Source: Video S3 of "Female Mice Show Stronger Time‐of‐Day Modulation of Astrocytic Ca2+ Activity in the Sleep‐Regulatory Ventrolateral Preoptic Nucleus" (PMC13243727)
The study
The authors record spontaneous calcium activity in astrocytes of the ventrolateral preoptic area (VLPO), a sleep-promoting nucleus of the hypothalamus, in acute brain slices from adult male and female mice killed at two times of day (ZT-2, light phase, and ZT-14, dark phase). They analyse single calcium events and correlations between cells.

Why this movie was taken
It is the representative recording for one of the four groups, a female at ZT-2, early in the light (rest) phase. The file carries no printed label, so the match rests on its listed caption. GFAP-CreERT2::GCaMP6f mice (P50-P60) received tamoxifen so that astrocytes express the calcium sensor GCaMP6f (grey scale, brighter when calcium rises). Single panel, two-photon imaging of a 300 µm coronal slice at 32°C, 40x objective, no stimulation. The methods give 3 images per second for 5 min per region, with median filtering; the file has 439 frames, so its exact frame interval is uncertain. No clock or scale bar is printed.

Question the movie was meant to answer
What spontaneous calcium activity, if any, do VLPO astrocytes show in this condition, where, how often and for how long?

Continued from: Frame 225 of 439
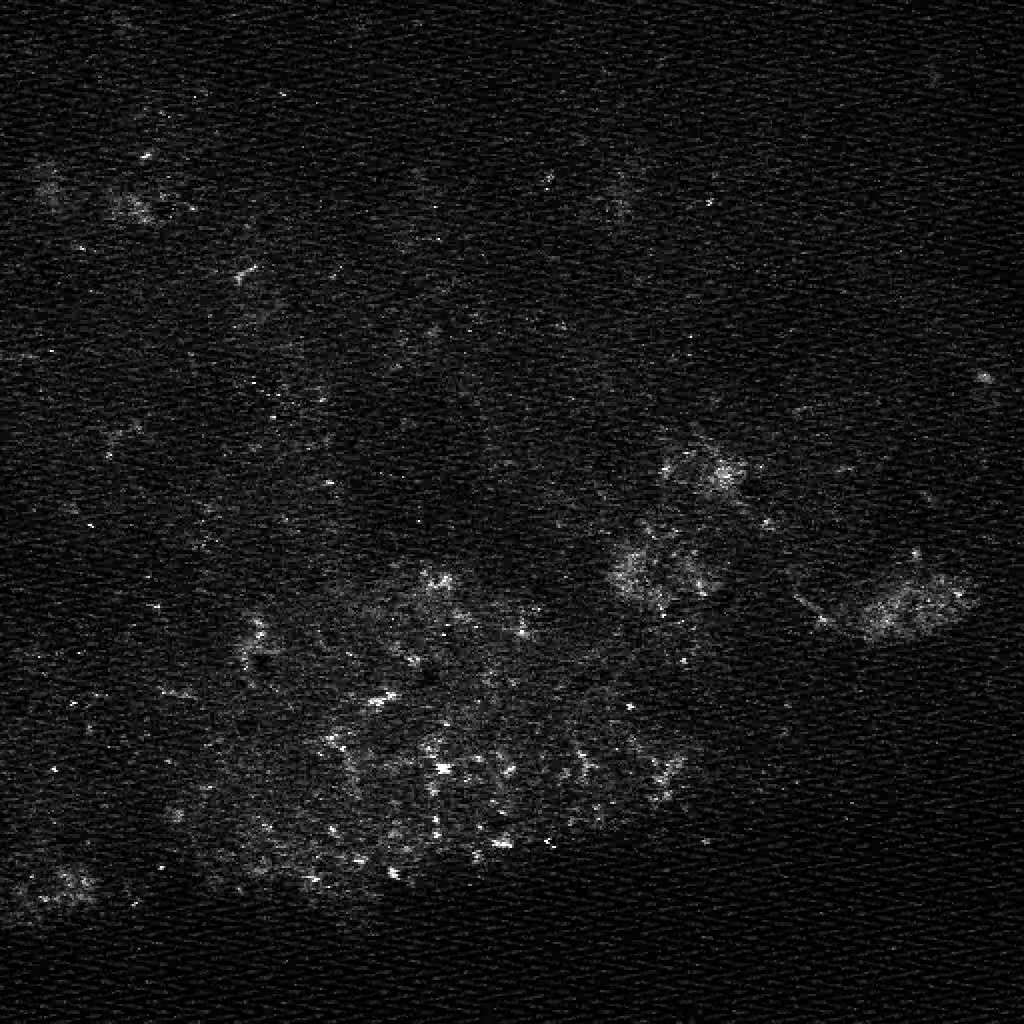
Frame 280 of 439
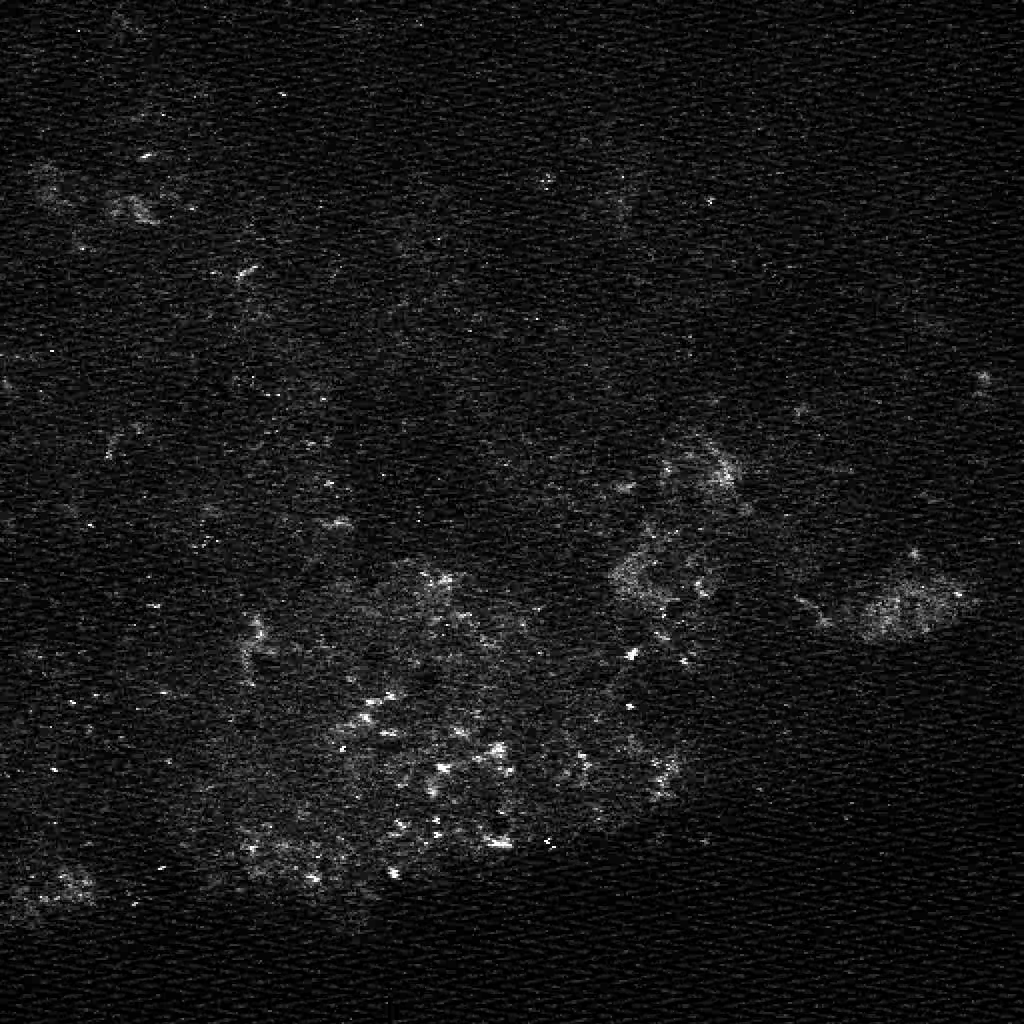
Calcium signalling stays local, and the middle process is among the most active sites. It lengthens its earlier event away from the persistent spot, collapses almost to that spot within about 2–4 s, then fires again along a longer stretch. After a quiet spell it is active once more at the end. Its peaks lie roughly 6–13 s and then 9–18 s apart, so it has no fixed rhythm; each event probably waits on store refilling and on fluctuating IP3 or calcium entry.

The spot on the ring-shaped territory flares strongly only once, during the second of these three events, further weakening the idea of shared input. The patch beside it gives one of the strongest flares of the interval and peaks about 2–5 s before the spot. Calcium could have passed between them inside one astrocyte, but the patch has also fired with no such follower.

Around the constant spot, one nearby patch flares twice, about 9–19 s apart. As its second flare fades, a curved process reaching the constant spot lights up, then a patch on the other side. This could be release passing between branches, but the path between them never visibly lights, so separate microdomains remain equally plausible. A compact site just beyond the ring-shaped territory flares at the end, while the oval territory stays steady.

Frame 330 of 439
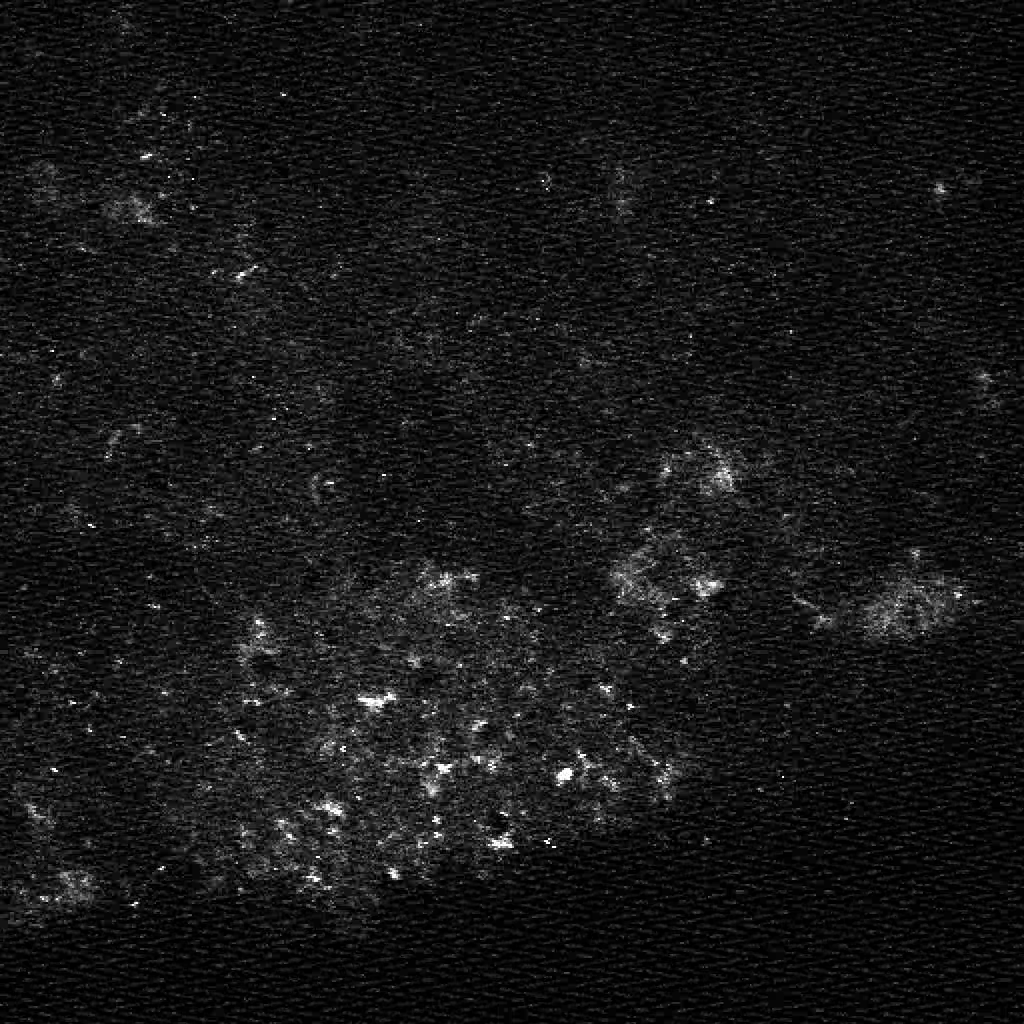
The astrocytes keep firing brief, local calcium events, and the middle process now gives two compact flares instead of spreading along its length. Its earlier event is nearly gone within about 3–6 s; it then flares beside the persistent spot, is quiet by the next view, and fires again about 11–23 s after that flare. Release probably stayed near the spot because IP3 or store calcium was too low to carry it further, though local calcium entry could look the same.

The spot on the ring-shaped territory fires after the first of these flares: it peaks about 2–4 s later, when the middle process is already fading, then falls back and is rising again at the end as the second flare is under way. Shared input reaching them with a delay is possible, but two repeats, earlier mismatches and no signal crossing between them leave chance plausible.

A patch near the tissue edge fires twice, about 14–29 s apart, on its own schedule. The site beyond the ring-shaped territory, newly active at the end of the last interval, fires twice more and is then quieter, so it has become another repeating site. A strong compact site near the constant spot lights up only at the end. The oval territory stays steady.

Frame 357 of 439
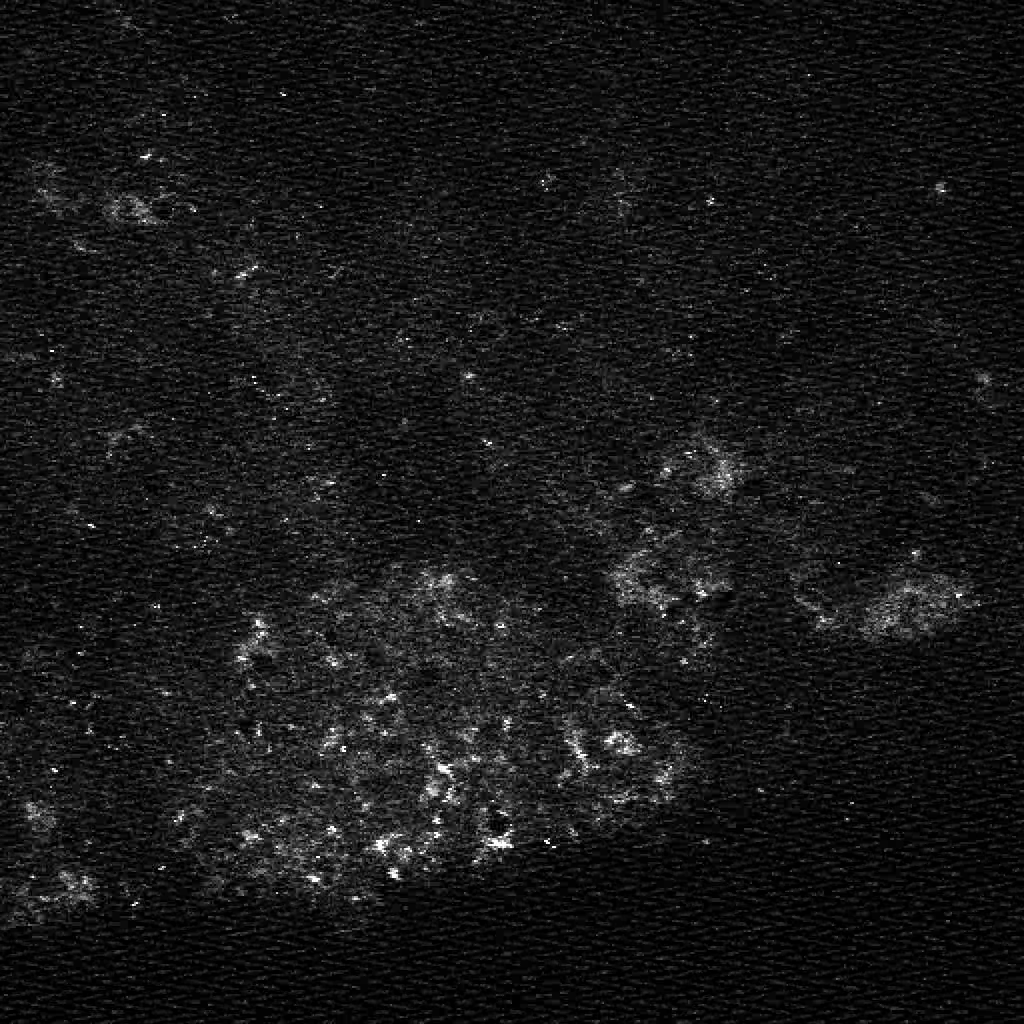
Short, local calcium events continue, and one may have passed between adjoining microdomains of the ring-shaped territory. Its spot is still active when a patch across a small dark gap flares within about 2–3 s. The spot then fades first, while the patch lingers for a view before going quiet. IP3 or calcium moving through that astrocyte's processes could produce this order, but the path between them does not clearly light, so two overlapping events remain possible.

The middle process loses its compact flare over the same 2–3 s. A site just beside it then flares, and the process itself gives a weaker event about 6–12 s after its last peak. The ring-shaped territory's spot does not flare with it, again weakening shared input.

The strong compact site that had just lit up also switches off within 2–3 s. By the end, a neighbouring elongated process and a small looped patch are active, as is a new site near the tissue edge. The oval territory stays steady.

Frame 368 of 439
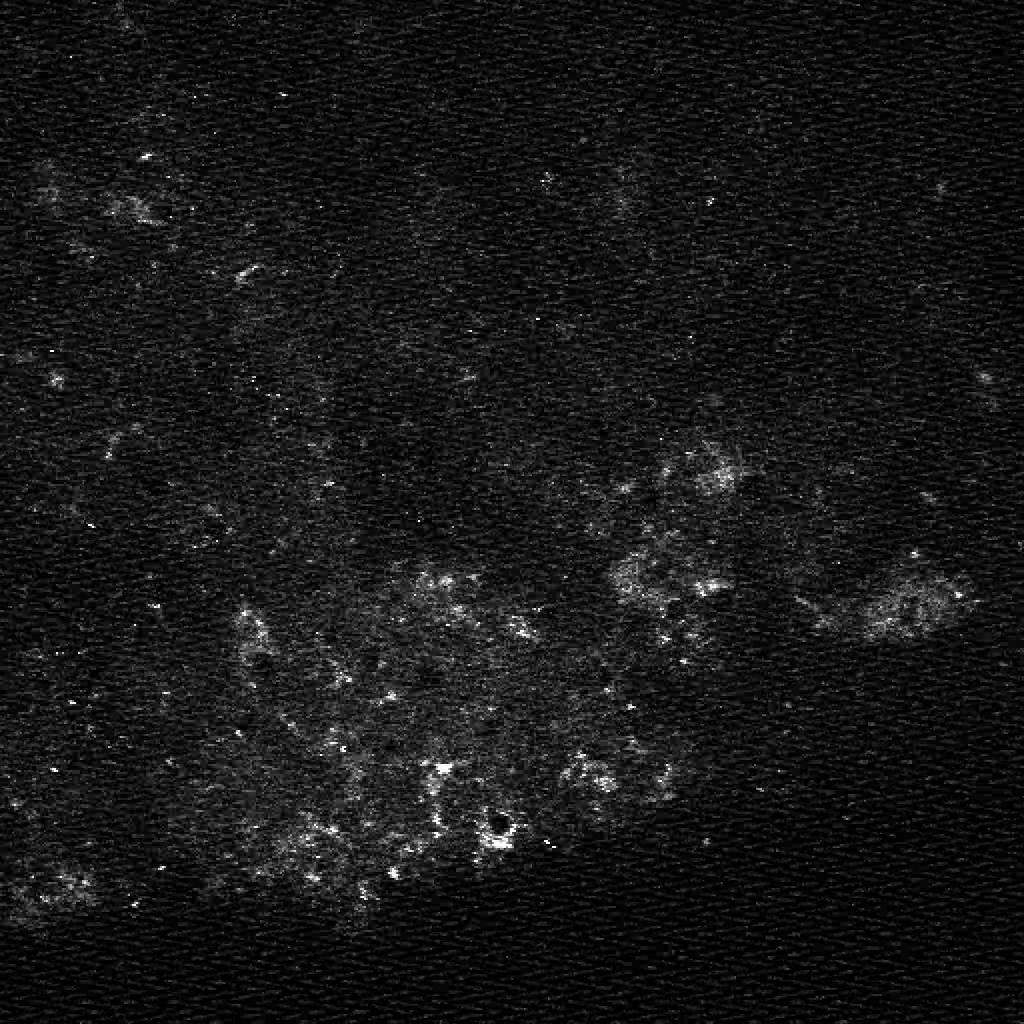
The most active site is now a process at the constant compact spot, while the middle process stays reduced to its own spot. A broad patch just below the constant spot grows over about 2–4 s, then collapses within the next 1–3 s to a spot with a thin strand leading away. The constant spot itself gains about 40% at that peak and then falls, so part of its signal, or of signal overlapping it, follows calcium. Release from the endoplasmic reticulum followed by pumping could explain the event, though calcium entry could also drive the rise. The late strand may be calcium lingering or spreading weakly along the branch.

The spot on the ring-shaped territory also peaks here, with no event in the middle process before it, so its firing does not depend on that process.

The elongated process and looped patch fade early, and a patch near the process's lower end is active at the end. Elsewhere, a small site below the upper cloudy patch lights up and persists, while signal climbs both sides of a round dark gap at the tissue edge, perhaps in processes around a vessel or neuron, and the crescent at its border strengthens. The oval territory stays steady.

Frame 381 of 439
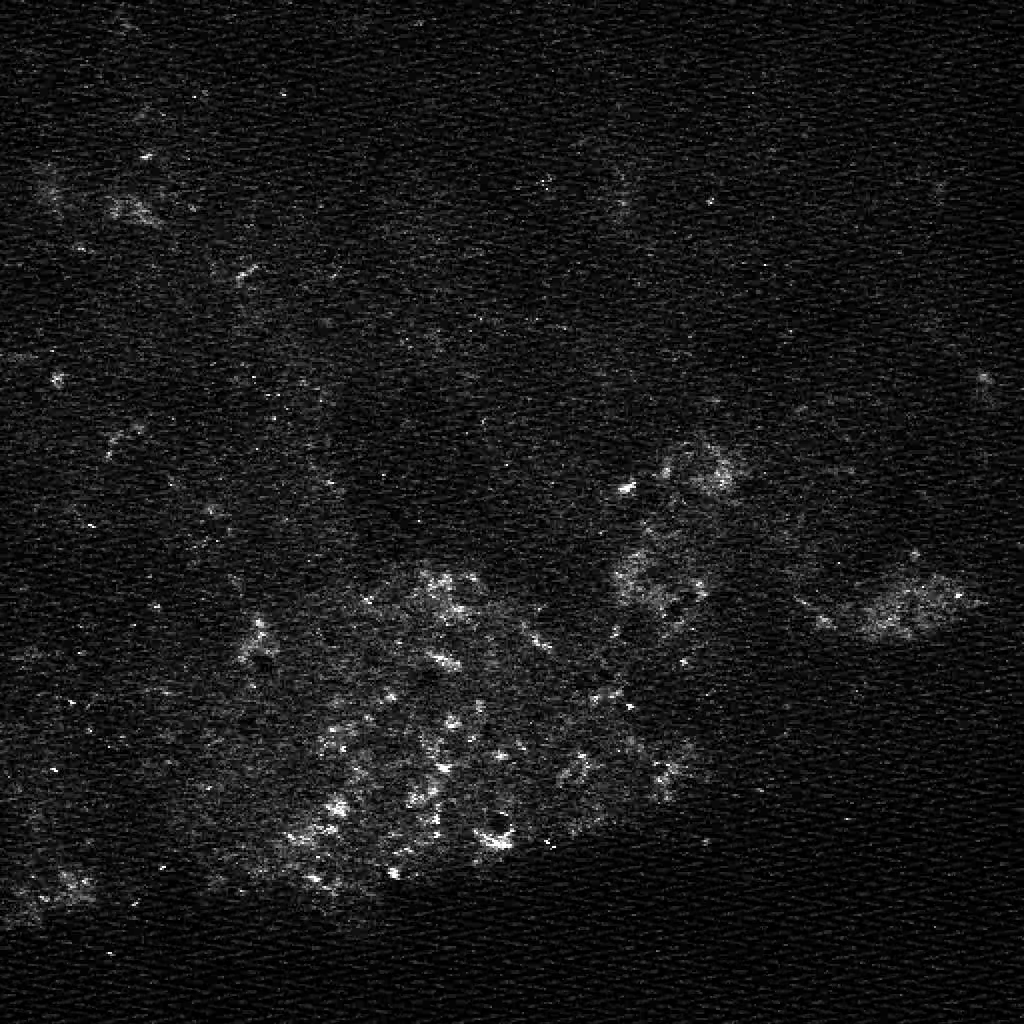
The astrocytes now show a denser cluster of local calcium events, most still following separate time courses. A short process bordering a dark gap below the upper cloudy patch lights up and stays active for at least 1–3 s, while patches toward the lower tissue edge strengthen. A site farther out flares and is gone within about 1–2 s. Several dark gaps sharpen as some of these sites appear, so a slight focal shift may contribute to their near-coincidence.

The process at the constant spot fires again, on both sides of that spot. A segment above the spot lights first and peaks; as it weakens within about 1–2 s, segments below the spot strengthen and break into separate patches. Release passing through the spot could do this, but no continuous front is visible. The middle process stays at its own faint spot.

Signal flanking the round dark gap at the tissue edge retreats to a crescent on one side, so the climb up the sides was transient while the crescent itself stays strong. The lower border of the ring-shaped territory also flares and fades, and a compact site beyond its upper side flares only at the end. The oval territory stays steady.

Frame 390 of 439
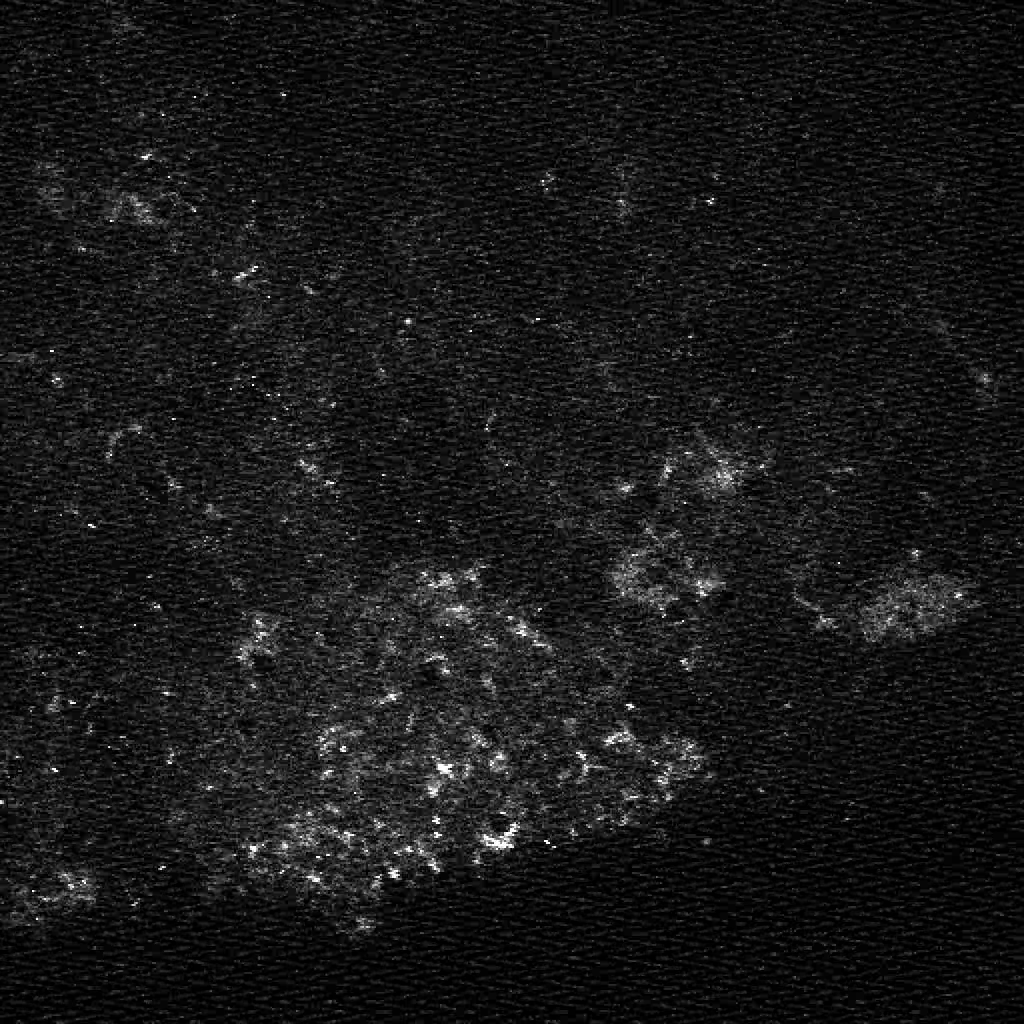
The dense cluster of calcium events is partly clearing, one microdomain at a time, over roughly 3–6 s. The short process below the upper cloudy patch fades gradually to a weak remnant, as slow pumping of calcium would produce. The compact site above the ring-shaped territory and a strong patch toward the lower tissue edge lose their peaks sooner, within about 1–3 s.

At the constant spot, the segments above and below it shrink and leave the spot itself. As the upper segment weakens, a short chain of spots beside it strengthens within about 1–2 s, then dims by the end. Release could have passed along a branch, but nothing visibly joins them, so separate microdomains remain possible. The middle process stays quiet.

New activity replaces some of the old: a thin process beside the upper cloudy patch brightens along its length and stays up, and late sites appear near the lower tissue edge. Signal beside the round dark gap climbs one side again. The oval territory stays steady, and no wave crosses the network.

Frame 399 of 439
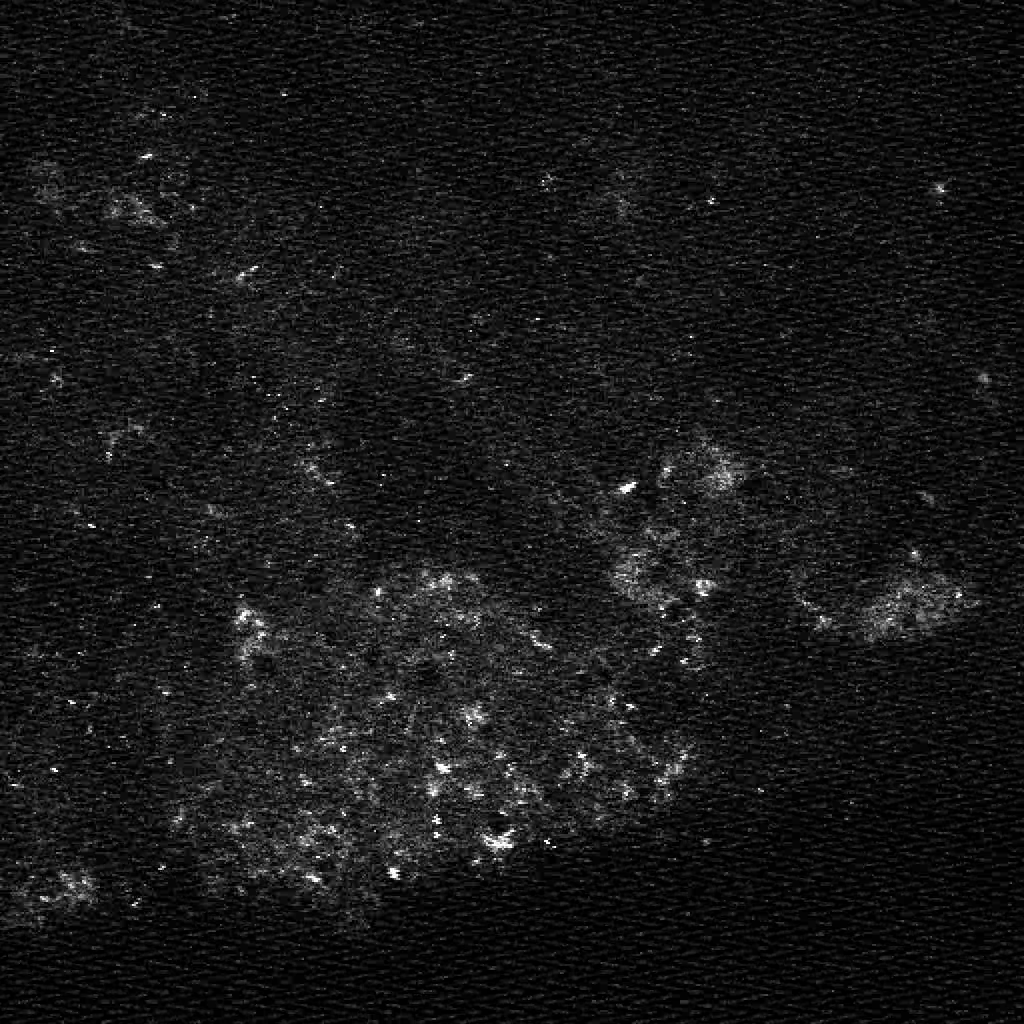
The process at the constant spot fires again and this time lights a branch. Between about 1 and 4 s into the interval, signal runs patchily and then as a nearly continuous oblique stretch leading away from that spot, with the far part peaking about 1 s after the near part; 1–2 s after its peak it breaks up. Release recruiting nearby IP3 receptors could join these patches, and pumping would then end the event, though calcium entry is not excluded. A patch just above lights near the branch's peak and outlasts it. It could have been triggered by the branch, but no lit path joins them.

The ring-shaped territory's spot peaks earlier and is fading while the branch is strongest, so the two are not driven in step. The middle process remains quiet. The compact site above that territory refires at the end, roughly 6–12 s after its last flare.

The thin process beside the upper cloudy patch shrinks to its far end. A remote site far from this cluster fires again and persists, while the oval territory stays steady.

